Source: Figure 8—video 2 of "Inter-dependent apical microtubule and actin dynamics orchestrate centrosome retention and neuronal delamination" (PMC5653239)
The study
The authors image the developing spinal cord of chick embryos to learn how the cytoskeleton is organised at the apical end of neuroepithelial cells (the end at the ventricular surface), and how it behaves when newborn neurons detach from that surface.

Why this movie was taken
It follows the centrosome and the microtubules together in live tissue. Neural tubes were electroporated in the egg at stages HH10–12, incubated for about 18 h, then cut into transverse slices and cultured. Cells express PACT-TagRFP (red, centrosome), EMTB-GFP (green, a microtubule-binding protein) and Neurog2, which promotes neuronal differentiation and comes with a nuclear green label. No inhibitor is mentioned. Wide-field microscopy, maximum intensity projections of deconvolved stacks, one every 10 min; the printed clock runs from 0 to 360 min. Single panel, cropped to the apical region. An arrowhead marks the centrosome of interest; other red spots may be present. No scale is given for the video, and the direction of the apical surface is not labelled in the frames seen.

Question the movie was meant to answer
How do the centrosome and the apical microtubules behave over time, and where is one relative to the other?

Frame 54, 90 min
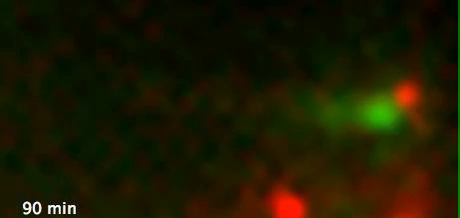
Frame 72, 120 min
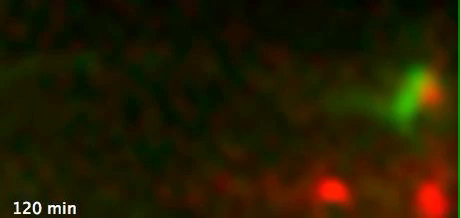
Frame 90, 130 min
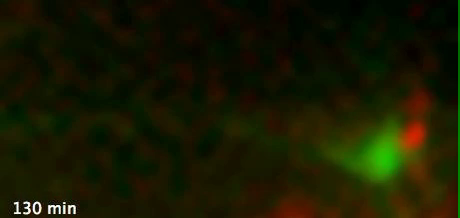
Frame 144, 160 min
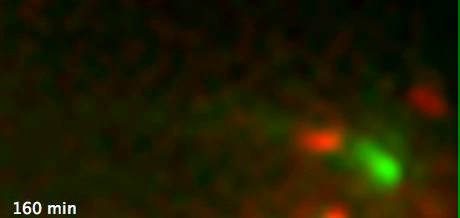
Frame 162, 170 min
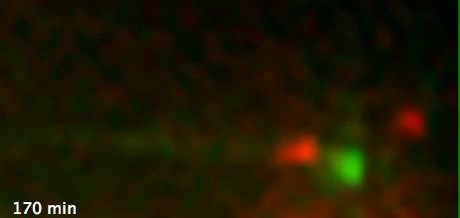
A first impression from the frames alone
The centrosome seems to go round one flank of the microtubule mass, not straight through it. Frames: PACT is apical to the EMTB mass at 120 min and apical-lateral at 130 min. At 140 min it overlaps the lateral part of the mass, on the same flank. At 150-160 min it is basal and still slightly toward that flank. The direction from patch to centrosome therefore turns progressively one way. Inference: the centrosome may slide round the edge of the array, or the whole apical tip may roll over. Both differ from dropping through the middle of the wheel-like array, which the earlier notes favoured. If it is the first, release could involve leaving one side of the ring. Projection hides depth, and only a few 10-min steps define the turn.

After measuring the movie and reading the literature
Centrosome slips past microtubule clump slightly off-centre
In one newborn chick neuron pulling away, the centrosome moves from the outer to the inner side of a dense microtubule clump, slightly off-centre but overlapping the clump midway, so the movie cannot show whether it went round the edge or through the middle.

A 3D test, a channel-registration check and a second doubly labelled cell are all missing, so what follows concerns one transit in one cell.

In this movie a differentiating chick neuron is about to shed its apical tip. The centrosome begins on the apical side of a dense knot of microtubules and ends on the basal side. The first reader proposed that it goes round one flank of the knot.

The passage is real. Measured against a nearby faint red spot, assumed fixed, the knot shifts by a net 14 pixels between 130 and 160 min while the centrosome travels about 96. The centrosome is above the knot's centroid in five of five images. The vector swings from 8 to 33, 75, 166 and then back to 157 degrees. Each image is held over several file frames.

The inference is weaker. A vector from a centroid to any object passing in a straight line turns one way unless the line hits the centroid; straight paths missing by 10-15 pixels give nearly the observed angles. What matters is the miss distance. At 140 min, the only image caught in transit, the centrosome lies within the 70% contour of the microtubule signal, with green extending beyond it on the supposed outer side. Red bleed-through is too small to explain this. The offset then is about 10 pixels, roughly 0.25 um from the printed scale bar, under one raw camera pixel as inferred from the stated optics. Sections were 1.5 um apart, larger than the 0.89 um ring the authors measured. Neither a central nor a front-or-back route can be resolved.

Some measurements favour the reader. Four consecutive images are at least 10 pixels to one side, unlikely for a noisy path through the exact centroid, and the knot's long axis rotates in the same sense. But the bias was already present in 12 of 13 images from 10 to 130 min, at 24 +/- 14 degrees, which points to a tilted or lopsided arrangement. Rigid rolling alone fails, because the separation goes from 18 to 11 to 64 pixels.

Of two other centrosome movies opened, both with a membrane label, one shows a weak one-sided offset on a tilted end-foot, and one looks in line.

The authors print this cell in Figure 8B and suggest passage through a microtubule-actin tunnel. They do not report the side in the passages read. Their Figure 8 supplement appears to show a centrosomal spot off-centre in a ring, so off-centre passage is compatible with their model.

Verdict: passage and one-sided offset seen in one cell; cause untested; a flank route is not shown, and an in-plane route wholly outside the knot is disfavoured.

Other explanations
1. Slide round the OUTSIDE of one flank in the image plane, about 10%. For: constant side (5 of 5), and a path near the upper edge of the patch as it stands at 150-160 min. Against: at 140 min EMTB extends beyond the centrosome on that side. With a ring radius of about 0.45 um plus the centrosome radius, an in-plane outside path should lie about 0.6-0.9 um out, not 0.25 um (inference); the moment of closest approach may, however, have fallen between images.
2. Passage in front of or behind the mass in depth, about 10%. Not testable in a projection with 1.5 um sections.
3. Tip or array rolls over, about 10%. For: the EMTB long axis turns in the same sense, about 60 deg at 120 min, 98 at 140, 136 at 160. Against: at 130 and 150 min aspect ratio is only about 1.25-1.43 with threshold-dependent axes, and the separation goes from 18 (120 min) through 11 (140) to 64 px (160), so rigid rolling alone fails. Partial tilting or reshaping alongside translocation remains possible.
4. Artefact of channel shift, identity swap or bleed-through, about 5%. For: offset of about a raw pixel, registration unverified. Against: bright and faint red spots stay distinct from 130 min; bleed too low.

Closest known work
PMC5653239 (source; passages and figures opened) is the nearest: same cell, same apical-to-basal passage, same overlap at 140 min. It reads this as passage through a tunnel. All that is left as new is a measured one-sided offset of 0.25-0.6 um in 1 cell, of unknown cause.
PMC7252506 (opened by keyword): later chick study of cilium remodelling after apical abscission; the passages seen do not describe the route past the ring.
PMC7892903 (review, opened by keyword): cites the chick wheel-like array and basolateral cilia in nascent mouse cells before delamination (Wilsch-Brauninger 2012, not opened); a laterally placed cilium, not a route round a microtubule condensation; a lead only.
PMC6592889, PMC8566538 (not opened; search listings): general background.
Five searches returned no title or opening reporting a flank route; weak evidence of absence.

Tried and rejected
Monotonic turn as evidence of a flank route: rejected, any off-centroid straight path gives it.
Exact passage through the EMTB centroid: disfavoured by one-sided offsets, which counts against a simple central-drop reading.
Red bleed-through explaining the yellow at 140 min: rejected.
Identity swap with the faint second spot: unlikely.
Channel registration from background texture: uninformative.
Basal process as a cell axis from faint green: too noisy at 150-160 min.
Whole-tip rigid rolling as the sole cause: disfavoured by changing separation, although the long-axis rotation is in its favour.
Fig 8-video 1 automatic tracking at 80-90 min: failed, not used.
STED model in Fig 4-video 2: hollow-looking array but no centrosome.

